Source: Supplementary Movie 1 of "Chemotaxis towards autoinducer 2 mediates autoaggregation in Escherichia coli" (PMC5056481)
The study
The authors load suspensions of E. coli W3110 into small channels and use microscopy to test how adhesins, swimming motility, chemotaxis and the secreted signal autoinducer 2 (AI-2) bear on autoaggregation (clumping).

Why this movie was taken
It is the wild-type recording for early kinetics; a companion movie shows a non-chemotactic mutant (ΔcheY). Cells were grown at 37 °C to mid-exponential phase and resuspended in tryptone broth; kinetics were recorded at OD600 0.5 and room temperature (20 °C). The strain probably carries a Dam plasmid that locks the surface adhesin antigen 43 ON (general text, not the caption). Single panel, phase contrast, ×10 objective, no fluorescent marker. The caption gives the first 20 min at 1 frame per 2 s, played at 7 fps; only about half of the 600 frames in the file are distinct. Observation began roughly 3 min after loading. No printed clock or scale bar; the paper gives the field as 1.2 × 0.72 mm (about 1 µm per pixel if uncropped).

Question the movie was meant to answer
How are wild-type cells distributed in the channel, and does this change over 20 min, and at what pace?

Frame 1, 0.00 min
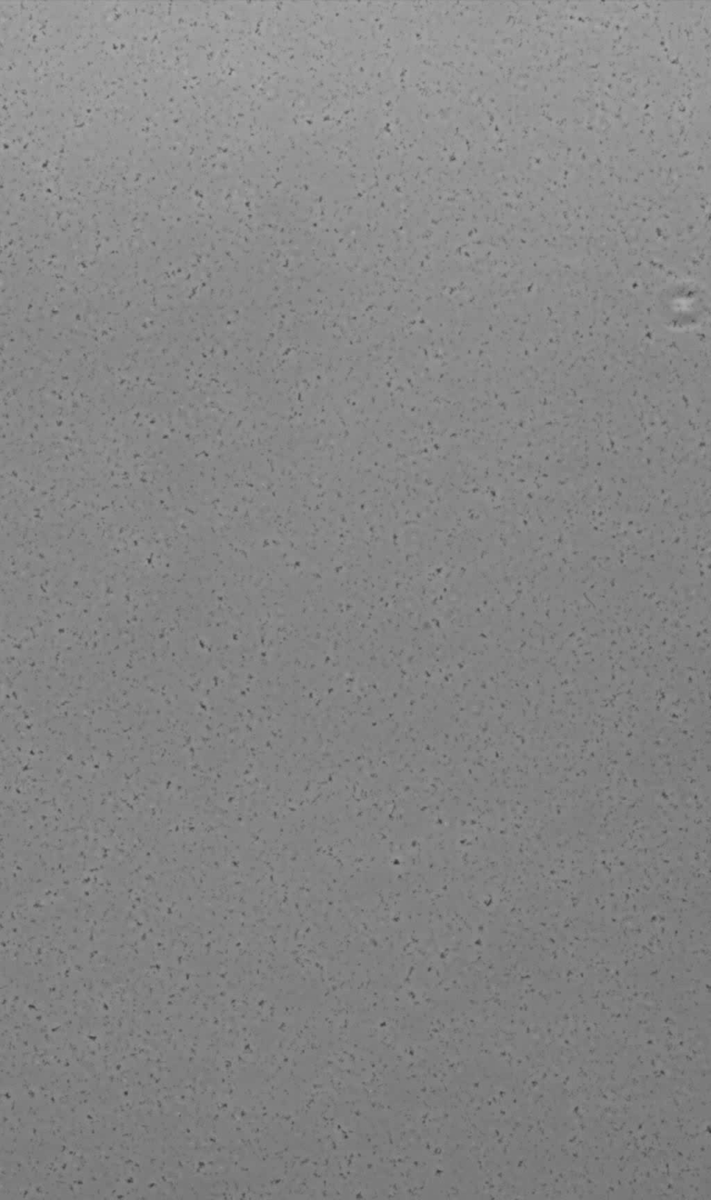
The system is a suspension of wild-type *E. coli* in which cells can both swim and stick. Each cell is driven by rotating flagella and alternates runs with tumbles. CheY, once phosphorylated by the receptor-coupled kinase CheA, triggers the tumbles, so cells can bias their runs up an attractant gradient. Antigen 43, probably locked ON here, is an outer-membrane autotransporter whose exposed domains bind each other on neighbouring cells, but only at nanometre range, so cells must first collide. From other work, *E. coli* makes AI-2 with LuxS, secretes it, and senses it as an attractant through the binding protein LsrB and the receptor Tsr. A small cluster could therefore become a source that recruits more swimmers. The recording asks whether and how fast such cells gather; the ΔcheY companion tests the need for chemotaxis.

About 3 min after loading, the population is still dispersed. Cells appear as small phase-dark specks spread through the whole field, with no large clump and no cleared zone around any point. A few darker or paired specks could be dividing cells, early adhesive contacts or chance overlaps in depth; one still frame cannot separate these, nor show who is swimming. This is the near-uniform baseline against which any gathering can be judged.

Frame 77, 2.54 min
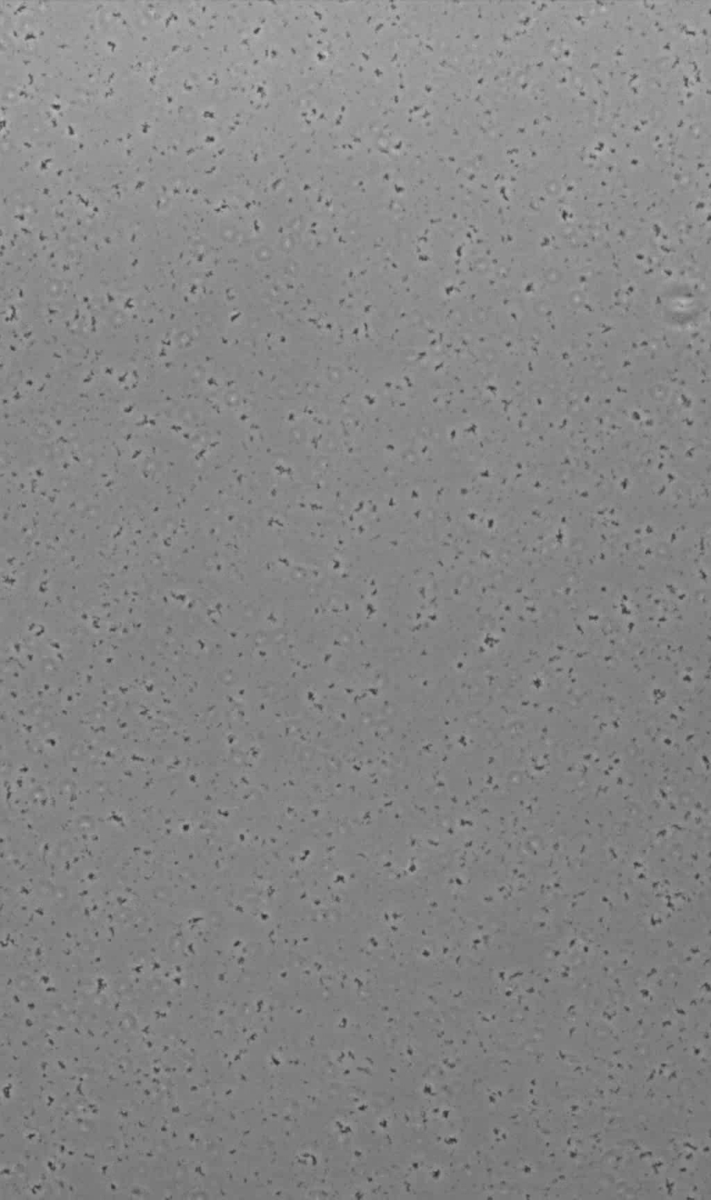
The cells are now sticking together into many tiny clusters: the fine, even scatter of single cells has thinned, and darker, irregular groups, probably of a few cells each, stand between clearer patches. The shift is gradual, showing within the first minute and plain by about 1.7 min. Some clusters then hold nearly the same place for the better part of a minute, so these are lasting contacts rather than the chance overlaps considered earlier, and division is far too slow to explain them.

Antigen 43 is probably locking cells together after swimming collisions. At this density a swimmer should meet a neighbour roughly every half minute, perhaps ten times sooner than by diffusion alone. Clusters arise throughout the field, with no dominant centre, so random encounters could suffice and chemotactic recruitment is not yet demonstrated. Joining is not the whole change: the in-focus dark area grows about 1.8-fold while the number of bodies hardly falls, so cells and clusters are probably also settling into the focal plane; faint rings suggest others still lie out of it.

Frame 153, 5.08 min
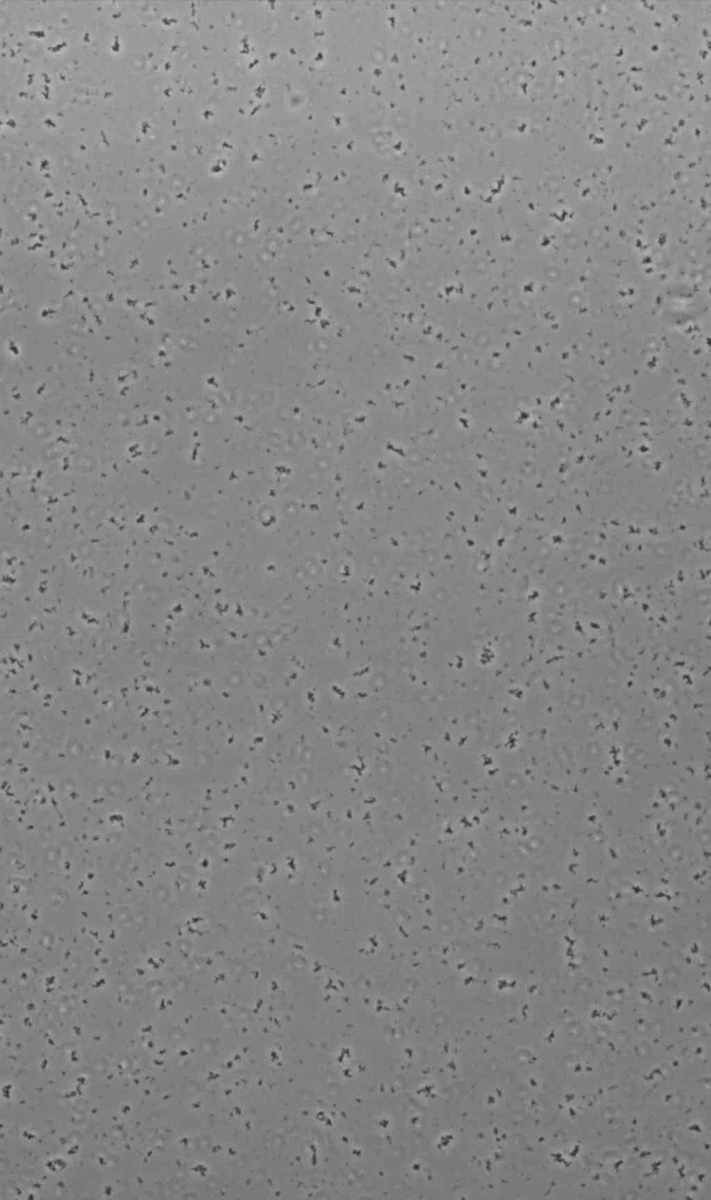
The clusters are coarsening: the single-cell background keeps thinning, while larger, irregular clusters, some elongated or branched, become common throughout the field. Growth is gradual, with no sudden collapse into one centre.

Existing clusters are probably gaining both captured swimmers and other clusters. Right of the field's centre, two or three neighbouring small groups drew together after about 3.8 min and by 4.7 min looked like one elongated body, which persists now. A compact knot below them has stayed nearly in place throughout, supporting durable adhesion. Open, uneven shapes would fit antigen 43 holding cells where they first touch, with little rearrangement.

Clusters this size should diffuse only a few micrometres per minute, so merging across 10 µm or more probably needs help from attached cells' flagella or from flow stirred by swimmers. AI-2 chemotaxis could also bias encounters, but no directed streaming toward a cluster is resolved, so random collisions remain sufficient.

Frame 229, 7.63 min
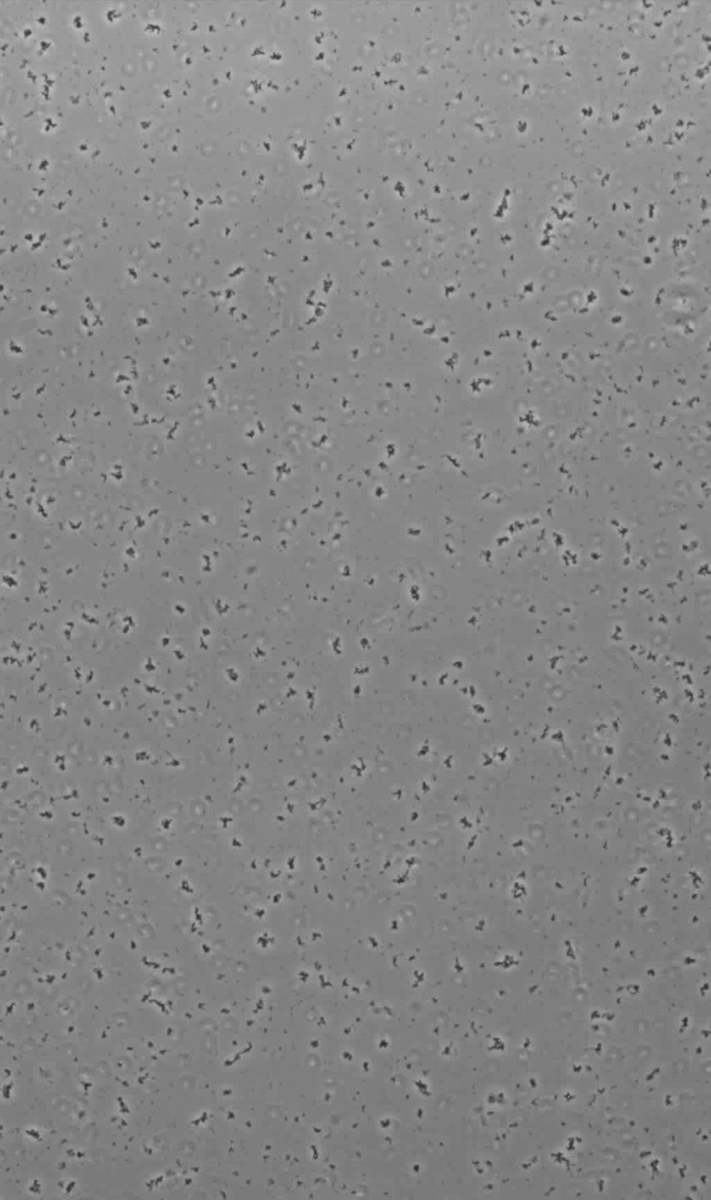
Clusters keep coarsening, and they are now more mobile than the earlier pinned examples suggested. The field holds fewer isolated specks and more branched groups, still spread everywhere with no dominant centre.

Right of centre, one cluster took in or drew close to its neighbours by about 5.5 min, then stayed as a single branched body while turning and changing outline. That fits lasting antigen 43-type contacts with some flexibility. The compact knot I called nearly fixed rolled into a dense crescent against its left-hand neighbour by about 6.25 min, pressed on it until about 6.4 min, and had left its place by 6.5 min without being held. A minute or more of stillness is therefore weak evidence for permanent attachment, and touching a neighbour is no guarantee of capture.

Between 7.2 and 7.6 min, several clusters formed a loose arc roughly 90 µm across, too fast for diffusion of bodies this size. Attached cells' flagella, swimmer-stirred flow or shared attraction to AI-2 could each bring them together. Gaps remain in the arc, so it is probably not yet one adhered aggregate.

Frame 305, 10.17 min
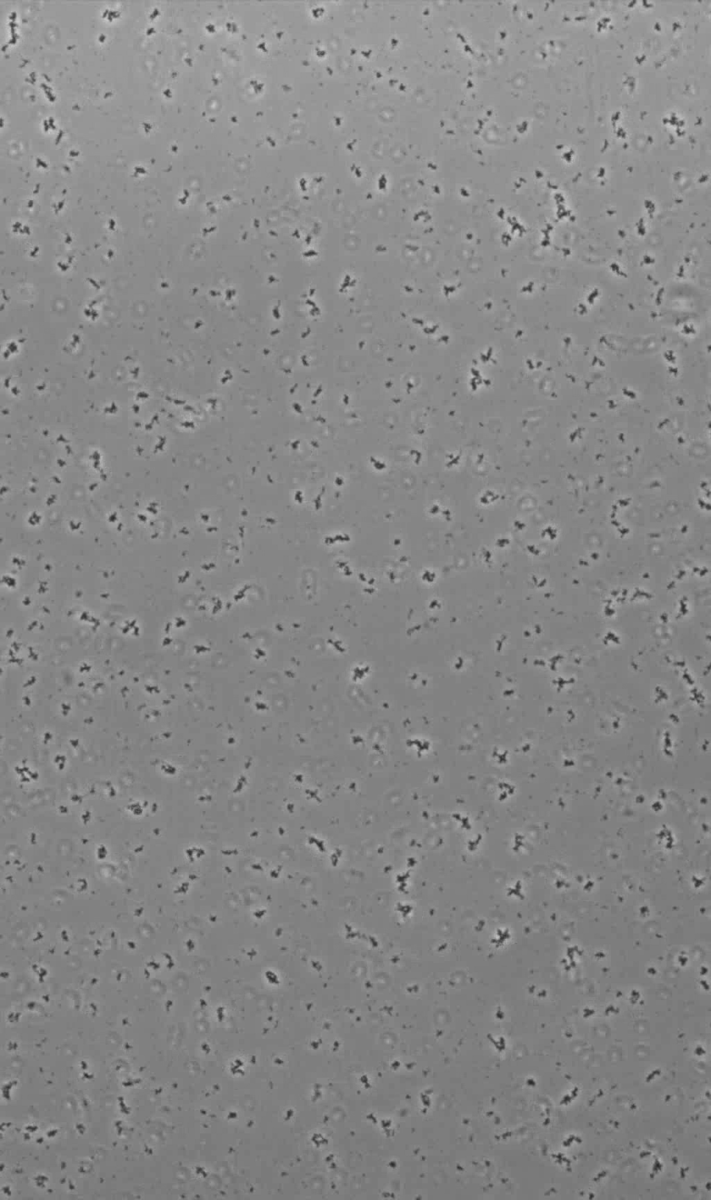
Aggregation continues by clusters joining clusters, but gathering alone does not guarantee sticking. The loose arc broke up within about half a minute, its members separating by 8.5 min, so it was a transient grouping, as its gaps suggested. Above its former place, a merger lasted: small clusters lay side by side at 8.9 min, two had joined by 9.3 min, and by 10.2 min a third, roughly 25 µm away before, was touching or nearly touching them as one branched body.

Lasting union probably needs surface contact so that antigen 43 can engage; before that, flagella or stirred flow can separate neighbours as readily as bring them together. An oblique chain nearby has barely moved all interval, perhaps resting on the channel floor, while others drift.

Aggregates are somewhat larger and fewer, yet many small bodies remain, with no dominant centre. The arc's dispersal gives no support for strong attraction there, though weak AI-2 recruitment remains possible.

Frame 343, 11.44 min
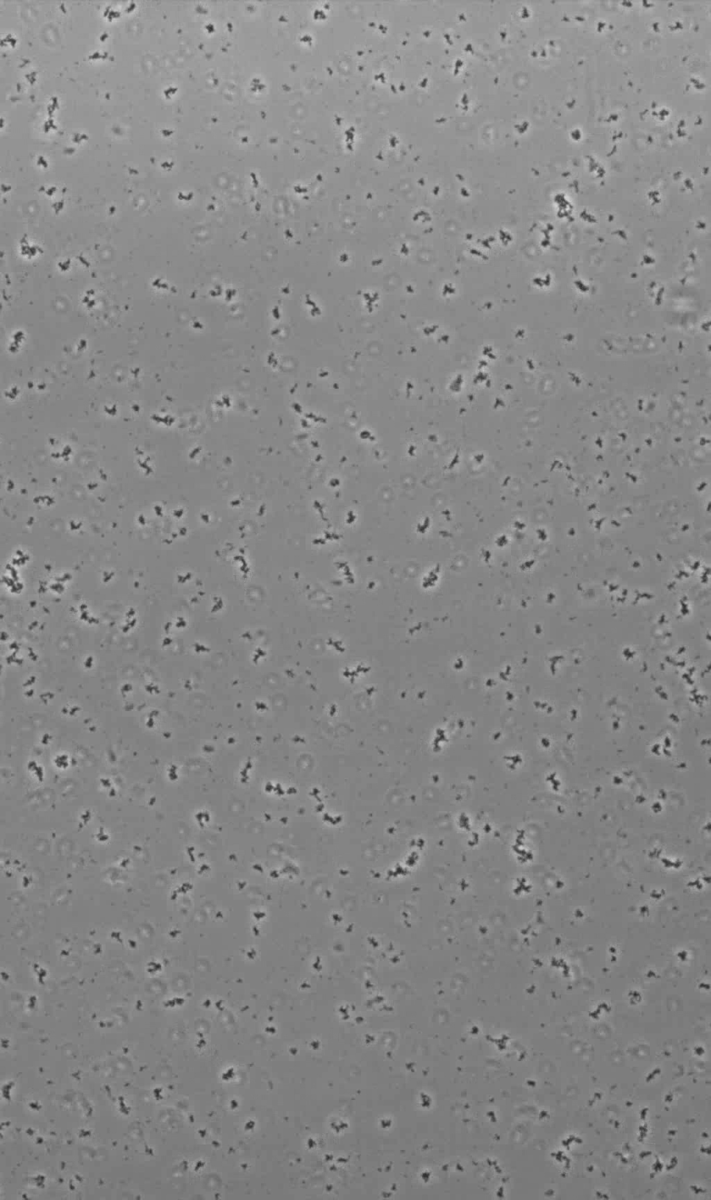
Coarsening continues at its earlier pace even though groups both gather and loosen: the number of in-focus bodies falls by almost a tenth over this interval, while many small ones remain beside the branched ones, and still no centre dominates.

In the upper right, one aggregate grows by capture. Neighbouring groups drew into a longer chain with it around 10.8 min and moved off again; then a mobile cluster swung down onto its upper end at about 11.15 min, folded against it within some 6 s, and is still there at 11.44 min, making that part wider and denser. Folding flat probably lets many antigen 43 contacts form at once, though some 12 s is a short test.

Below it, several groups packed together by about 11.2 min, yet stood apart about 12 s later. Apparent touching is therefore not proof of adhesion: they may have overlapped in depth, or had too few antigen 43 bonds to resist flagellar pulling or stirred flow. An almost stationary oblique chain nearby also became shorter by about 11 min, so resting in place does not guarantee staying intact. Local gathering without retention still leaves AI-2 attraction undecided.

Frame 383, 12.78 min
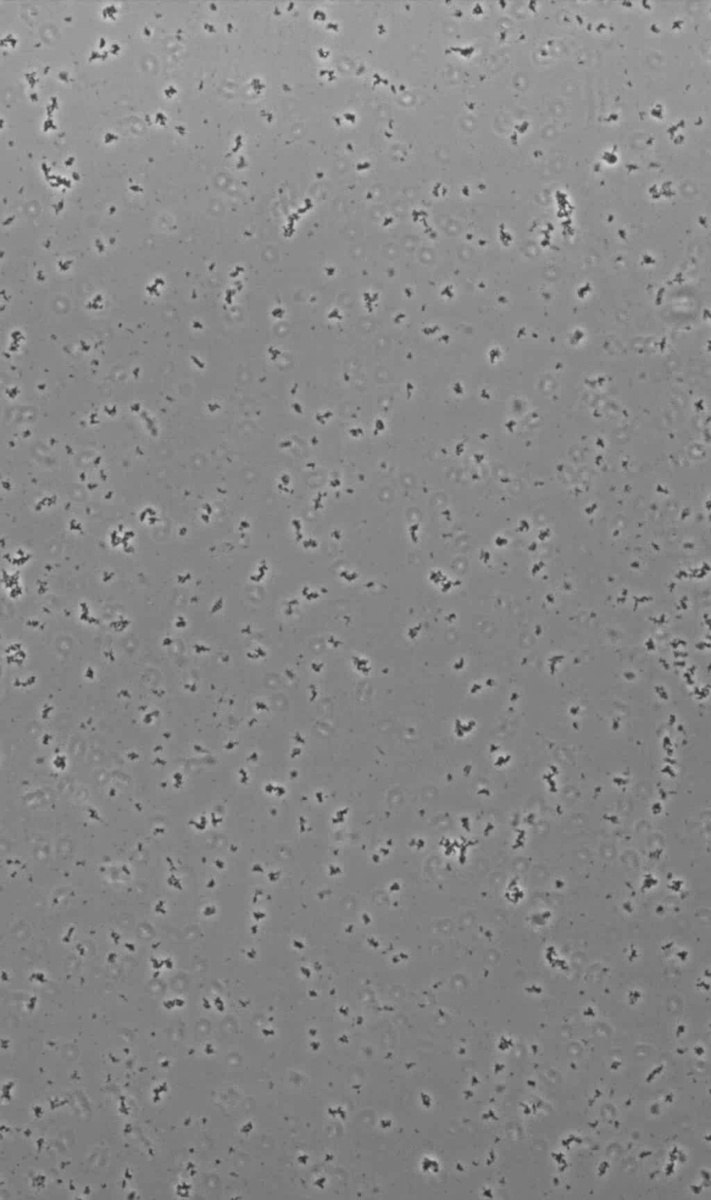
Established aggregates now survive by changing shape and grow by capture, while looser groups keep exchanging members. The upper-right aggregate gains a second cluster, which touches its lower end by about 11.74 min, folds in beneath it and remains there. Right of centre, one multicellular body persists through the whole interval: it stretches out by about 11.9 min, swings round, and ends as a more compact, branched cluster not far from where it began. That supports the earlier idea of antigen 43 contacts that hold yet let subclusters pivot.

Lower down, an oblique chain draws into a compact knot within about 15 s, and a second chain settles beside it after 12 min. Near 12.6–12.7 min the knot shifts some 25 µm to that chain, and within about 6 s the two fuse into a larger branched body, still whole at 12.8 min. Toward the right edge, a cross-shaped cluster gives way to a loose column of separate groups. Shifts this quick fit flagellar pulling or stirred flow better than diffusion. Aggregates remain scattered without a dominant centre; their size keeps rising steadily through such captures, and AI-2 attraction is still untested.

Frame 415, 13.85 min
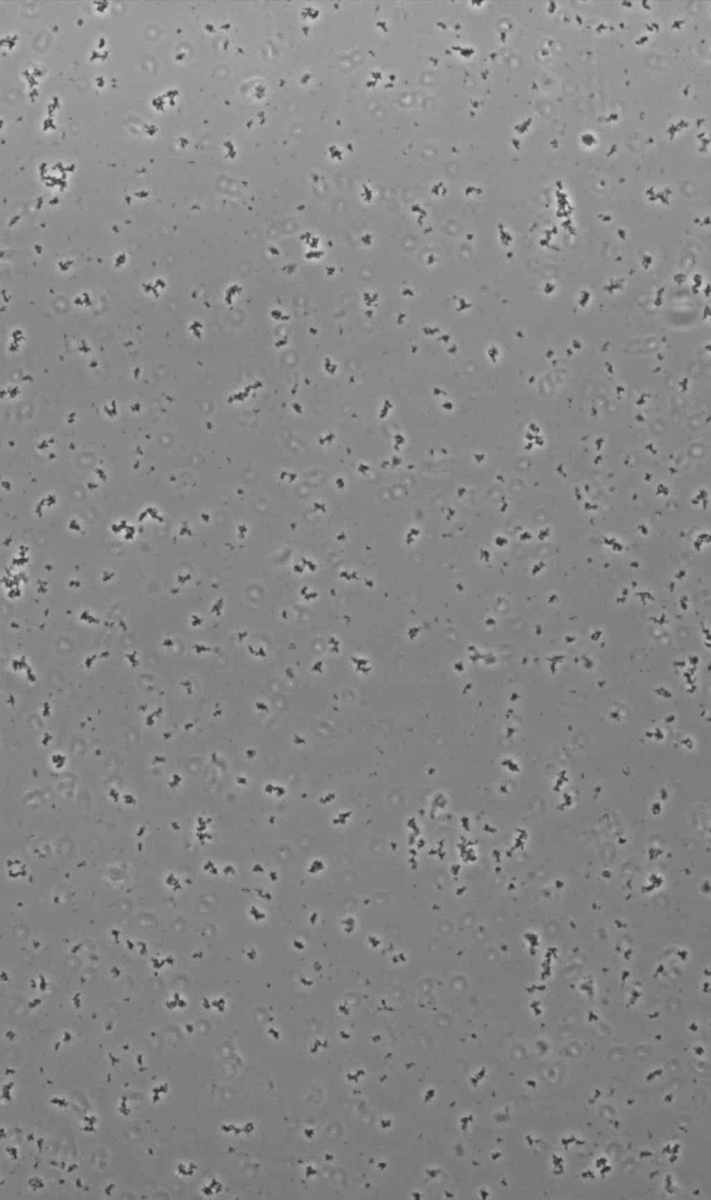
Aggregation is now centring locally on anchored cores: bound cells hold their place while mobile clusters gather round them, mostly without fusing yet. The branched body low and right of centre stays within about 10 µm all interval, folding compactly near 13.1 min and then reopening. That supports lasting antigen 43 contacts, probably with some hold on the channel floor. Neighbours line up beside it by 13.5–13.7 min in a row roughly 100 µm across, but gaps return by 13.85 min, so most are probably not adhered.

Above it, two clusters meet near 13.1 min and part within about 10 s. One then drifts toward the crowd, blurring as it changes height. Another, higher up, travels about 80 µm and also leaves focus, while nearby clusters stay put. Flagellar pulling or flow above floor-bound clusters could carry them.

The right-edge column disperses within 10 s, so the local crowd only weakly hints at AI-2 attraction.

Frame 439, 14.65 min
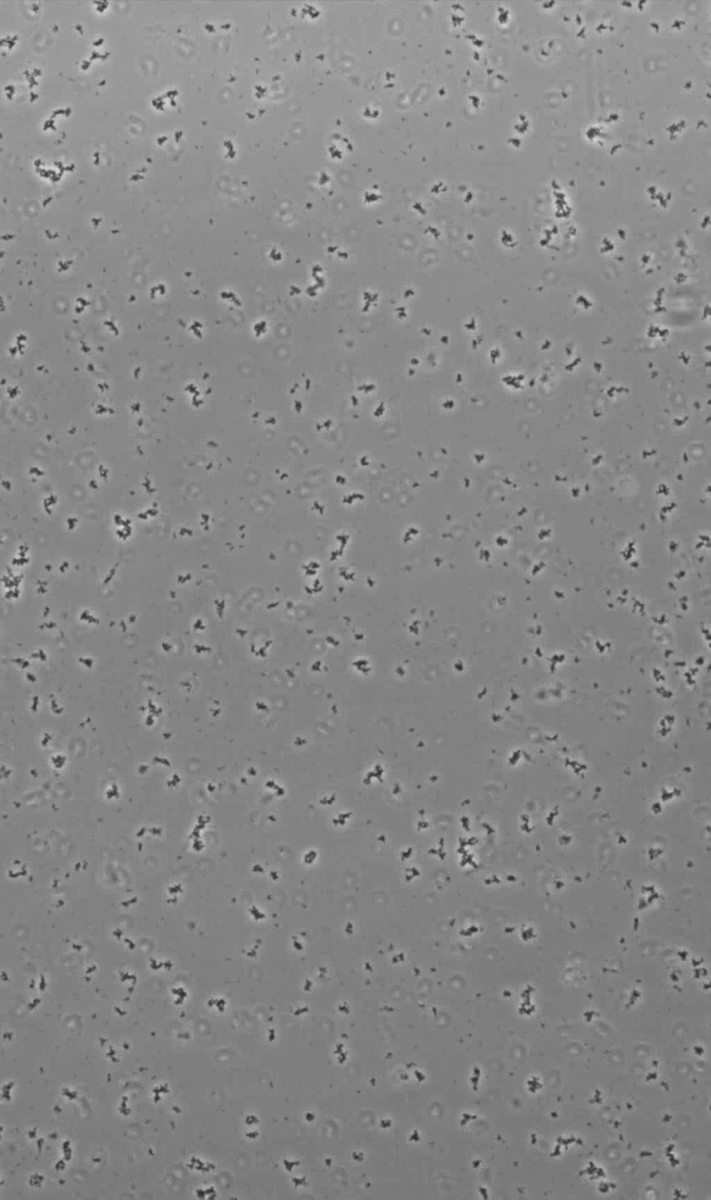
Anchored aggregates persist while mobile ones travel past or pause beside them, so encounters still outnumber lasting unions. The lower-right crowd crosses 14.1–14.4 min as a loose ring, then thins while its branched core stays put; my earlier picture of aggregation centring on such cores was therefore mostly a passing gathering, which weakens the hint of AI-2 attraction.

Higher up, a group of about four lobes tightens near 14.0 min and then travels some 50–60 µm, fastest between 14.1 and 14.4 min at roughly 2–3 µm/s. Its lobes rearrange but largely stay together, ending near a stationary cluster without clearly joining it. Adhesion, probably through antigen 43, seems strong enough to withstand whatever moves it, whether unbalanced flagellar thrust or stirred flow; nearby clusters that stay still are probably floor-bound.

Close by, a mobile cluster touches or nearly touches a fixed one at about 14.25 min, then leaves within some 15 s. The tall aggregate above keeps its main body but sheds the cluster that had sat at its lower end for almost three minutes: from about 14.4 min the piece swings, turns level and lifts out of focus. Even a contact that old can fail. Small bodies remain throughout, so net coarsening is slight.

